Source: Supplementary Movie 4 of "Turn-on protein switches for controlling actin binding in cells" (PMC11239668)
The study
The authors engineer genetically encoded proteins whose binding to filamentous actin is meant to be controlled by an outside stimulus (a peptide, a small molecule or light), and test them in cultured cells.

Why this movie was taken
It tests a dimeric version of the light-responsive design in single cells. Live HEK 293T cells express dOptoLifeact: the short actin-binding peptide Lifeact fused to a light-sensitive LOV2 domain, meant to block it in the dark, plus a self-dimerizing peptide and the red fluorescent protein mCherry. The single greyscale panel most likely shows the mCherry tag, so brightness reports where the engineered protein is, not actin directly; the channel is not stated for this movie. Confocal imaging. Blue light was pulsed every 2.5 s for 8 min, with an image after each pulse. The printed clock (h:min:s) runs from 00:00:00 to 00:07:57. Scale bar 10 µm.

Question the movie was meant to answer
During blue light pulses, does the distribution of the engineered protein or the shape of the cell change, and if so when and where?

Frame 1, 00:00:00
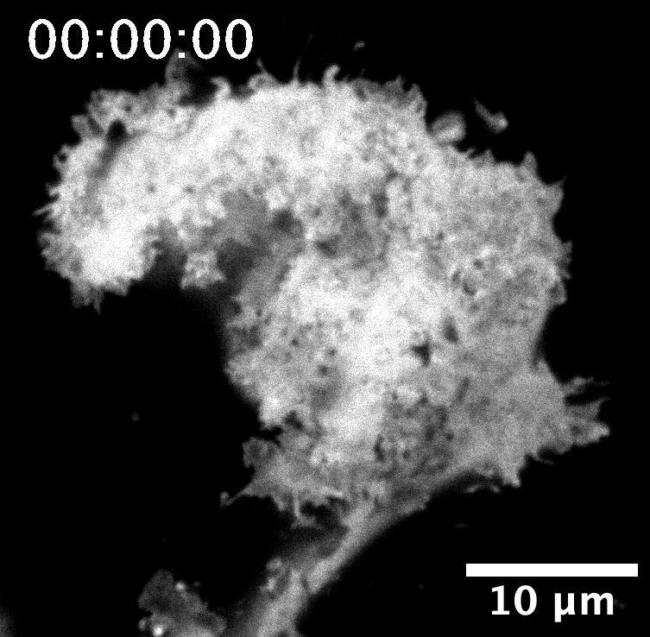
This HEK 293T cell carries a light-gated actin binder, which at the outset is spread through most of its cytoplasm. In dOptoLifeact, the folded LOV2 domain is meant to mask Lifeact in the dark. In other LOV2 tools, blue light unfolds the Jα helix within seconds; the isolated wild-type domain recovers in the dark with a time constant of about 55 s (PMC3867380), so pulses every 2.5 s should hold many molecules open. Lifeact alone binds F-actin only with micromolar affinity (PMC7717565). Pairing two copies should strengthen binding through avidity and might let one dimer bridge two filaments, so the experiment can reveal both relocation onto actin and any mechanical effect on the cell.

The cell is broadly spread, with a curved lobe, a margin fringed by short spikes and small ruffles, and a thicker process extending from its base, all signs of an actin-supported edge. The presumed mCherry signal is bright and mottled across the body, with small gaps that are probably vesicles or organelles excluding the protein. No stress fibres or continuous cortical rim stand out, which fits a largely unbound pool. However, the brightest parts sit close to the recording's ceiling, so a bound fraction in the lobe and central body could be present yet hidden. Larger dim areas may simply be thinner or out of the focal plane. Because images follow pulses, this may not be a strictly dark state.

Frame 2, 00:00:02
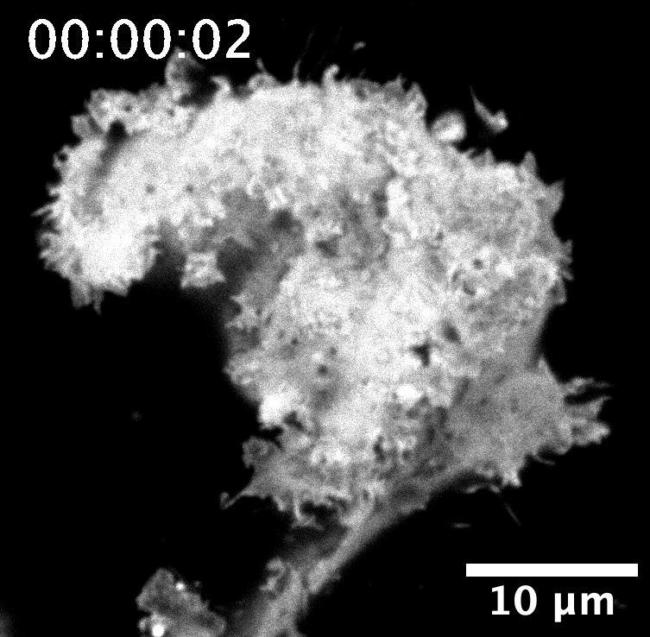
Within one pulse interval, the engineered protein's signal rises along the cell's ruffled surfaces while the cell keeps its shape. The tall ridge in the upper body and the ruffles at the base gain about a fifth, and the left lobe's fringe, the right-hand ruffles and the spikes at the right tip brighten too. The smooth flat region beside those spikes and the lower process do not change, and the upper body, already close to the recording's ceiling, could not show much change. Thin, filopodium-like processes beyond the margin become easier to see.

Early light-driven capture could look like this: opened LOV2 exposes Lifeact, and soluble dimers, which should diffuse several micrometres in 2 s, collect where cortical F-actin is dense, with no new synthesis. But the small round bodies in the material beside the lower process, which are unlikely to be F-actin, brighten sharply in the same step, and separate fragments outside the cell appear together with them. A small focus change is therefore at least as likely, perhaps with some binding on top. The unchanged outline and the persistence of the larger dark gaps argue against contraction so far; any mechanical effect of crosslinking would have to come later.

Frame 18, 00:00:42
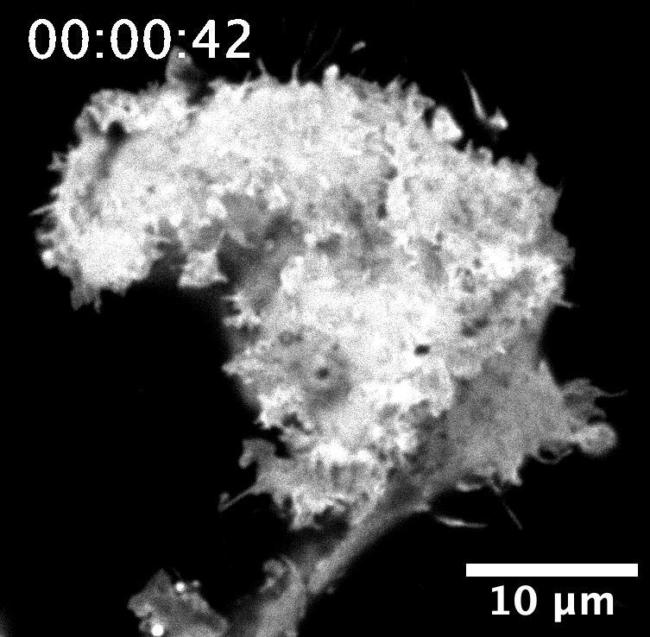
Over these 40 s the cell holds its footprint while its actin-rich surface keeps remodelling, so any mechanical response to crosslinking is still local at most. Ruffles at the base change shape and brighten by about a third, steadily rather than at once, while the flat region stays level: either ruffles are growing there or their actin is collecting the engineered protein. A lobed fold beside the flat right-hand region spreads slightly toward it, and the neighbouring triangular gap shrinks to a small dark spot. At the right tip, a cluster of spikes swells from about 10 s onward and rounds into a bleb-like knob by 40 s, while a thin process below the cell becomes longer or comes better into focus.

Arp2/3-driven ruffling and filopodial turnover normally work on this timescale, so ongoing dynamics could explain all of this without the tool. The engineered protein stays brightest in folds and ruffles, yet no fibres or continuous cortical rim emerge. Either binding reached a quick balance within the first pulses, or the bright folds largely reflect thicker cytoplasm. The knob could be a weak spot in the cortex, but a single one is not evidence of contraction.

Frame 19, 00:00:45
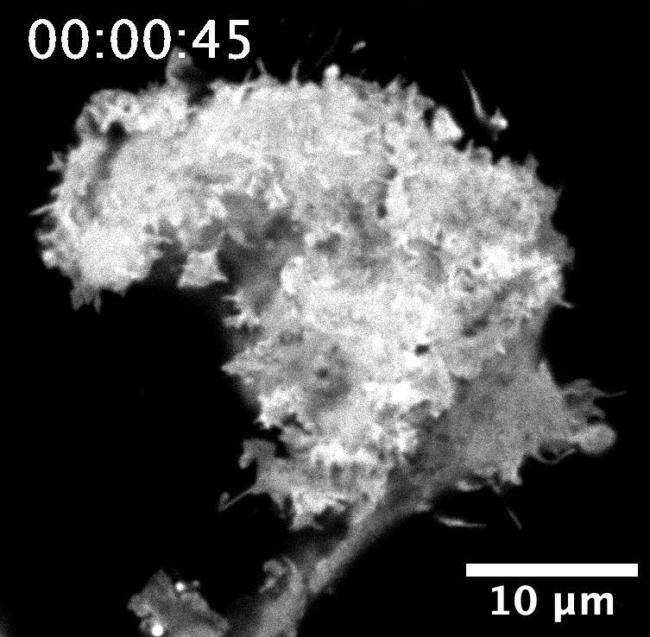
The cell's actin-rich surface barely changes over this single pulse interval. The outline, marginal spikes, rounded knob at the right tip and larger dark gaps all stay in place, so there is no sign of contraction, and no stress fibres or continuous cortical rim emerge.

The engineered protein looks about 5% dimmer at once in bright and dim regions alike, including the smooth flat region and the lower process. That is not the signature of capture, which should drain the soluble pool while sparing or brightening actin-rich folds. It is too quick for protein degradation, and cumulative bleaching would not come as one sudden step. A small fall in excitation or detection explains it best. Small folds and ridges in the upper and central body look more distinct mainly because the brightest cytoplasm has dropped below the recording's ceiling. This interval therefore says little about binding, except that nothing large moved onto or off actin within 2.5 s.

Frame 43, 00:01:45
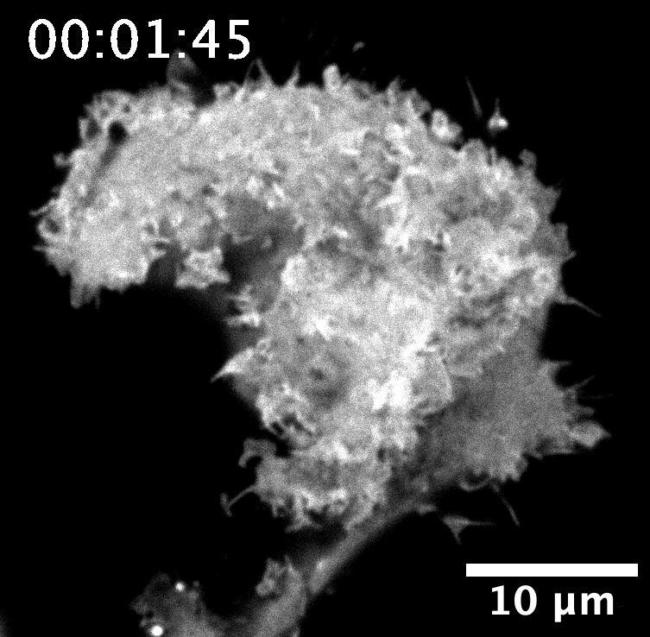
The engineered protein is shifting modestly toward cortical actin in some folds, although most of the cell's dimming has another cause. The flat region and lower process lose roughly 8%, but mainly in two sudden whole-cell steps, near 01:17 and at 01:45, with near-constant signal between them; a draining soluble pool or steady bleaching would not fall this way. Against that background, the tall ridge and the triangular fold in the concave margin hold or gain slightly, and a spike below that fold sharpens and brightens by about a sixth. These sites therefore gain roughly 10–25% relative to smooth cytoplasm, as capture predicts, though growth of the folds themselves could do the same. The triangular fold and knobs along the upper right edge also change from nearly solid to bright-rimmed with dimmer interiors, and short ridges emerge across the central body, helped by signal falling out of near-saturation.

The cell keeps its footprint, with no stress fibres or sustained contraction. The rounded right-tip knob shrinks into an angular projection, as a bleb does when its cortex re-forms, while a right-margin spike lengthens and the small dark gap closes. Such local turnover means that crosslinking, if present, has not frozen the surface.

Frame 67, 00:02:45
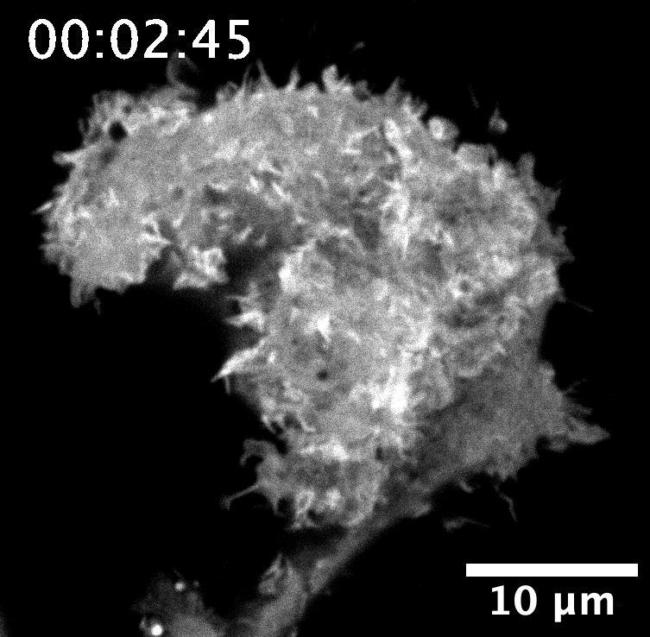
The engineered protein continues to resolve into short, actin-like structures on the cell surface, consistent with ongoing capture from a shrinking soluble pool. Around the concave margin and across the upper body, streaks roughly 1 µm long emerge gradually from the fading cytoplasmic background. They are probably microvilli or small dorsal folds with F-actin cores; no long stress fibres appear. The flat region loses about 12% over the minute, the tall ridge about half that, so some protein is probably held there. Bleaching can lower the background but would not by itself create this pattern, although changing surface relief could.

The thin processes outside the cell and a fragment below it fade through much of the minute, and a detached-looking fragment at the upper right fades mostly in the last 20 s. Their shared decline suggests slow focal drift as well as bleaching, more than retraction, so part of the sharpening could be a change of plane. The triangular fold and an upper-right knob also look less hollow now, so their earlier hollowing was probably partly shape or optical section rather than binding alone.

The main footprint holds while the spikes beside the right-hand flat region rearrange: local remodelling, without whole-cell contraction.

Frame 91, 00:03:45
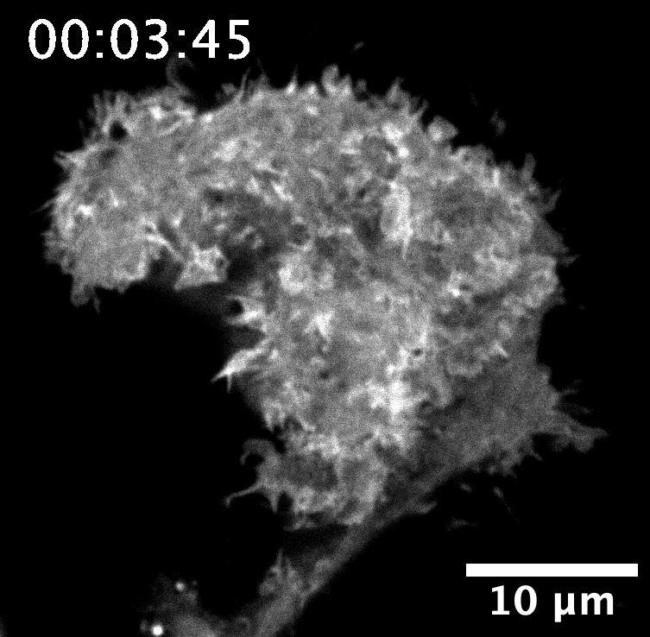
The cell's surface actin structures are persisting while the surrounding cytoplasm keeps dimming, which fits the engineered protein being held on cortical F-actin as its soluble pool falls. The tall ridge in the upper body, the star-shaped fold below it and the triangular fold at the concave margin all stay in place for the full minute. The ridge gradually becomes a better-defined, elongated fold with a pointed lower end.

The ridges dim too, so what grows is mainly contrast. Bleaching plus slow redistribution explains this better than strong new recruitment, and binding may be near balance.

Remodelling continues in small steps: the rounded knob at the upper right edge becomes angular, and small dark pits open in the central body and beside the concave-margin spikes, perhaps vesicles or gaps between folds. The long-lived ridges could reflect crosslinking that slows actin turnover, but no unlit period is shown for comparison. The footprint still holds, so no whole-cell contraction has begun.

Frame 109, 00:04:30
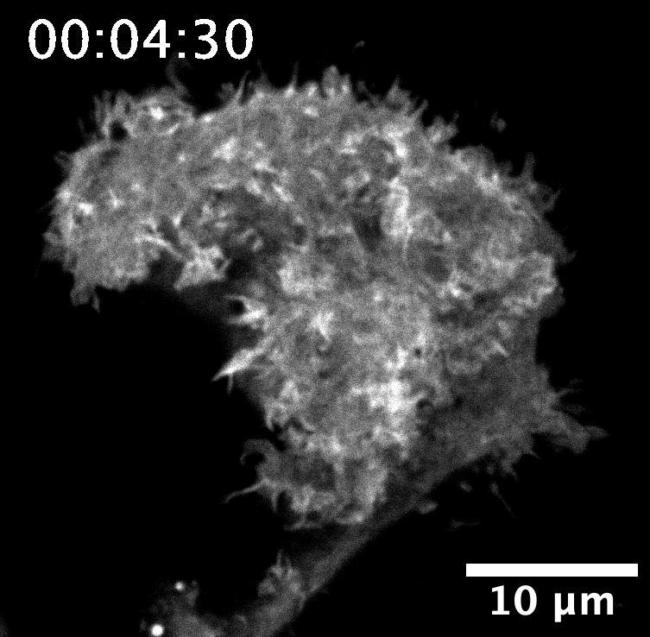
The cell's surface actin is still rearranging fold by fold, while the engineered protein stays concentrated on structures formed earlier. The tall ridge in the upper body keeps its position and pointed lower end, but its outline becomes more irregular. A curved, thin fold gradually becomes distinct on its right flank, and the hollow on its left darkens. Probably the cortex is being pulled or polymerized into new relief here, with the hollow a dip between folds rather than a site that lost protein.

At the upper right margin, the angular knob shrinks to a small ragged projection over the first half of the interval, as normal protrusion turnover would do. A dark furrow below the right-hand ruffles also deepens gradually.

The flat region and lower process fade slightly more, with no clear matching gain on the ridges, so bleaching near a binding balance remains the simplest reading. The footprint is unchanged: any crosslinking has neither frozen the surface nor contracted the cell.

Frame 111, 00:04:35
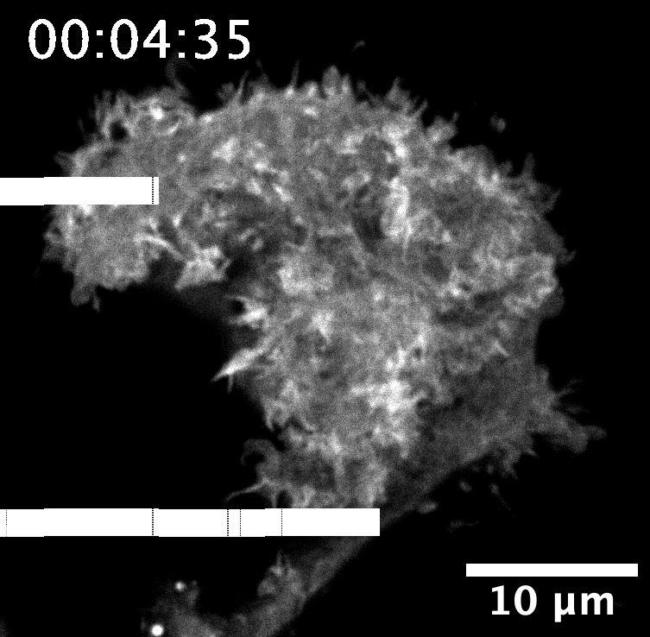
The cell's cortical actin and the engineered protein bound to it look essentially steady over these two pulse intervals. The triangular fold at the concave margin, the tall ridge with its pointed lower end and the spikes beside the flat right-hand region keep their shape and place. The thin process at the base at most bends slightly near its tip, a change too small to separate from ordinary filopodial flexing.

Five seconds would be ample for soluble dimers to diffuse to nearby actin, so the lack of a new gain on the ridges is consistent with binding near balance, as suggested earlier. It does not show that individual molecules are stationary, since exchange could continue at equal rates. The saturated bands that briefly cross the cell are a recording fault, not protein accumulation; they hide part of the left lobe and the base, but the visible outline shows no contraction.

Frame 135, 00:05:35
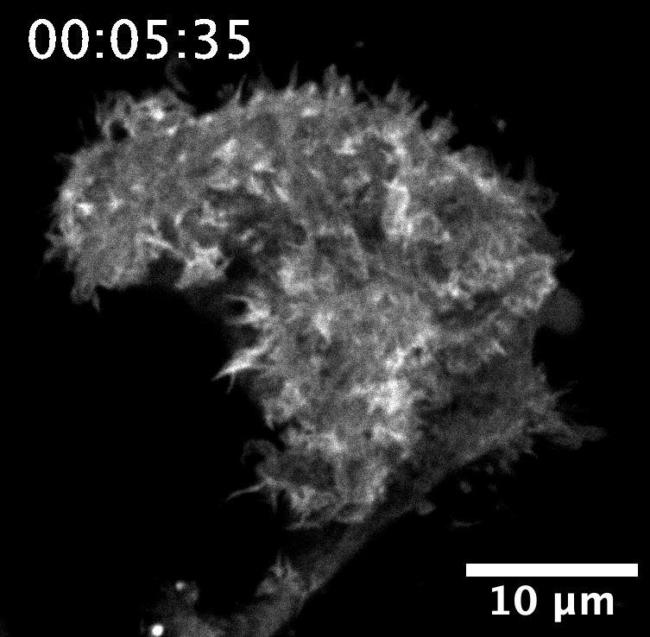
The cell is pushing out a smooth, rounded bulge at its right margin, between the ruffles and the flat region, most likely a bleb. It starts as a small bump and enlarges steadily over about 50 s, until it extends about 2 µm beyond the margin and is nearly 3 µm wide. In other cells, blebs form where membrane detaches from the cortex, or the cortex breaks, and pressure from actomyosin drives cytoplasm out, usually over 10–30 s (PMC4632591). The engineered protein fills this one evenly and dimly, with no bright rim, as expected if it still lacks an actin cortex. Its low signal next to the bright ruffles supports a small soluble pool and a cortex-bound remainder, although the bulge may be thin or lie partly out of focus.

In the central body, a straight strand about 3.5 µm long becomes distinct to the left of the tall ridge, with a fainter line running from its end toward the right-hand ruffles. These are probably F-actin bundles under tension, the first straight ones to stand out among short folds, although falling background could be unmasking older bundles.

The tall ridge and the flat region now fade by the same fraction, about 9%, so bleaching explains the dimming without further net capture. The main footprint holds. Crosslinking could have raised cortical tension or weakened attachment at the bleb, but one bleb could also be spontaneous or reflect light stress.

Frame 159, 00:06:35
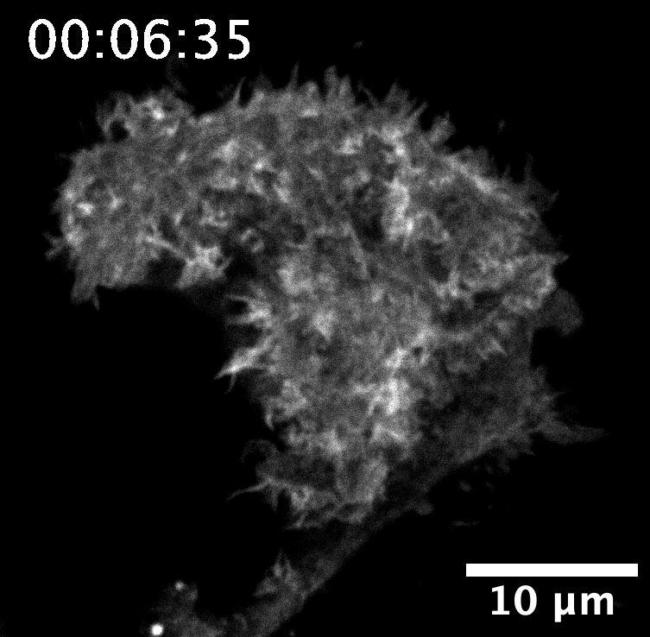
The cell has stopped inflating its right-margin bleb and is probably rebuilding a cortex beneath it. The bulge keeps its area, but from about 05:45 it slowly loses its round outline: its lower edge straightens and its outer end becomes a corner, with no sudden change. In other cells, an actin cortex re-forms beneath a stalled bleb and retracts it over 1–2 min (PMC4632591). Here dOptoLifeact begins to stand out in the outer corner, which keeps its brightness while the bleb's base fades with the rest of the cell. That fits new cortical actin at the corner, though there is no complete bright rim and no retraction. Detached-looking processes around the cell fade slowly throughout, so bleaching or slow focal drift continues, but it would not reshape the bleb.

In the dark hollow near the concave margin, two short bars gradually become a ring about 1 µm across. This could be actin around a vesicle or a small cup-like fold, and a single plane cannot tell which. The straight strand, tall ridge, triangular fold and concave-margin spikes persist while all regions dim by about a tenth. Surface remodelling is now several times slower than in the first minute, in every region examined, as expected if actin turnover is being stabilised, although light stress could do the same. The main footprint holds: one bleb has not led to wider blebbing or contraction.

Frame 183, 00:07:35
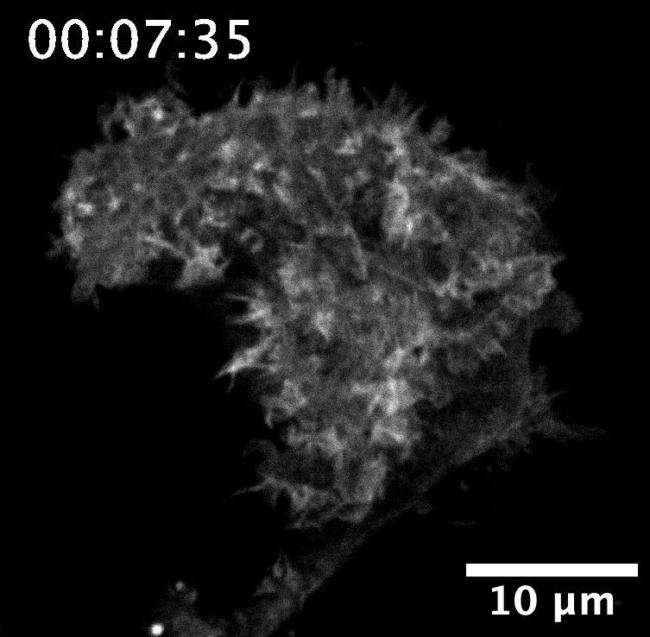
The cell keeps its straight, actin-like bundles and folds almost unchanged, which suggests a surface with slow actin turnover. The strand to the left of the tall ridge and the line running from it toward the right-hand ruffles were already distinct at the start of the minute. Their contrast rises only slightly and without a jump, so little new bundling need be invoked; dOptoLifeact is probably decorating bundles held straight by tension while the surrounding signal fades. The ridge, the upper body and the flat region all dim by about 11–13%, which is what bleaching alone would give. The flat region's rim also stands out more as its interior dims, consistent with an edge actin cable.

The bleb persists and does not clearly retract, but its outer corner now holds much more protein than its base: the corner fades little while the base loses about a sixth. In an otherwise uniformly dimming cell, this is the clearest local accumulation, and it probably marks actin returning to the bleb, although no full rim forms. The ring, triangular fold and concave-margin spikes barely move, and the footprint holds: nearly eight minutes of pulses have changed protein contrast more than whole-cell shape.

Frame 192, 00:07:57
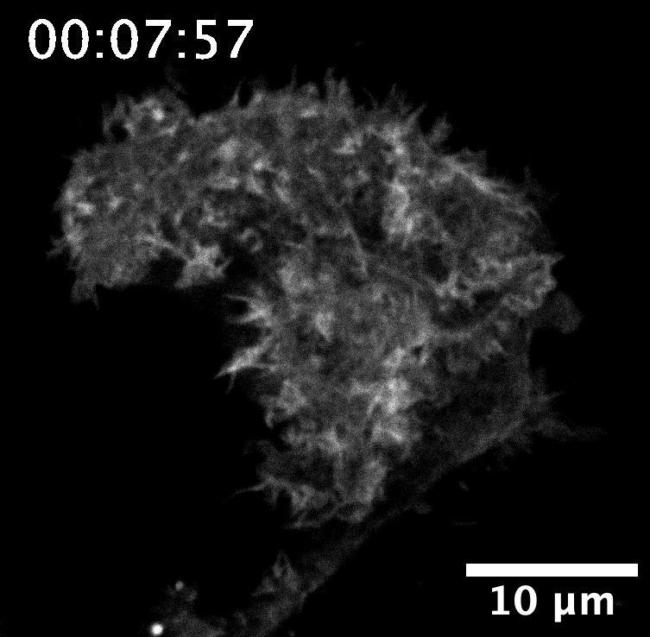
The cell ends the pulse series close to a steady state, with dOptoLifeact still marking the same cortical folds and bundles. The straight strand left of the tall ridge and its faint branch toward the right-hand ruffles persist for all 22 s, so they are real structures rather than a one-frame focus effect. Neither lengthens or gains contrast clearly, which gives no support for ongoing bundling. Actin-like lines become somewhat clearer along the upper right edge and in an arc below the right-hand ruffles, probably as the background keeps fading.

The bleb stays out with its outer corner brighter than its base, but no complete rim, and the footprint holds. Over eight minutes, the protein's pattern went from a diffuse haze to filament-like detail, mostly gradually, while shape changes stayed local. The cell's surface also quietened: change in the pattern of folds over 45 s is now about a tenth of what it was at the start. That fits light-driven actin binding that stabilises filaments, but bleaching and relief from near-saturation contribute to the contrast, and light stress could slow the surface. Without a dark recovery or an independent actin marker, neither reversible binding nor crosslinking is shown.

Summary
In dOptoLifeact, blue light should open LOV2 and expose Lifeact, and pairing should strengthen actin binding through avidity. At 00:00:00, the protein largely fills the HEK 293T cytoplasm, with the brightest parts near the recording's ceiling. Ruffled surfaces brighten within one pulse interval, but a focus change may contribute. Early dimming comes mostly in sudden whole-cell steps of about 4–5% (for example at 00:00:45), which are recording changes rather than redistribution. Between 00:00:45 and about 00:04:30, folds and ridges hold their signal somewhat better than smooth cytoplasm, as expected if protein is held on cortical actin. After that, most regions fade alike, as bleaching would do.

The cell surface remodels locally. A knob at the right tip swells from about 10 s, is round by 00:00:40 and shrinks by 00:01:45. Straight strands become distinct by 00:05:35 and persist to 00:07:57. A smooth, dim bleb grows at the right margin from about 00:04:35 to 00:05:30, slowly becomes angular, and collects protein at its outer corner without retracting. The cell keeps its broad shape, although part of the left lobe's fringe ends slightly further inward, which may be real retreat or a fading thin edge.

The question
The movie answers the question partly. The protein's distribution does change, from mottled and diffuse at 00:00:00 to folds and spikes by 00:03:45 and fine strands by 00:05:35. The change is strongest at the concave margin, upper and central body and right-hand ruffles, and most of the relative gain comes in the first four minutes. Cell shape changes only locally, most clearly at the bleb, with no whole-cell contraction.

Light-driven actin binding is the likely cause. In the same study's movie of the monomeric light-responsive Lifeact design in a HeLa cell, stress fibres emerge from a diffuse signal over a similar few minutes while the cell dims. Here, one cell without a dark baseline, dark recovery, bleaching control or actin marker cannot prove it, and cannot show crosslinking or that light caused the bleb.

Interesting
First, the surface slows down everywhere, not only along the concave margin. Change in the pattern of folds over 45 s falls about tenfold between the first and last minutes, and the outline area that changes falls from about 25 to under 10 µm² before the last minute. Dimer binding may stabilise filaments, but light stress or settling after the start of recording could also do this. The edges of the HeLa cell with the monomer slow less than twofold, but that is a different, flatter cell. I am fairly confident of the slowing and have low confidence in its cause. Tracking protrusions in unlit cells and in monomeric and non-binding controls would test it, as would photobleaching recovery of labelled actin.

Second, the bleb takes about 50 s to grow and then persists for over two minutes, longer than the 10–30 s expansion and 1–2 min retraction described for other cells (PMC4632591). Protein builds up only at its outer corner, so its cortex may re-form slowly and unevenly, perhaps because actin elsewhere is held by dimers. I am confident of the persistence and the uneven signal, but not of the cause. Imaging labelled actin, ezrin and myosin II, with and without blocking myosin by blebbistatin, would help.

Third, a bright spot in material beside the lower process stays bright while the cell fades. It could be mCherry in lysosomes or an aggregate, though saturation masks its bleaching. My confidence is low; a lysosome dye and unsaturated imaging would test it.

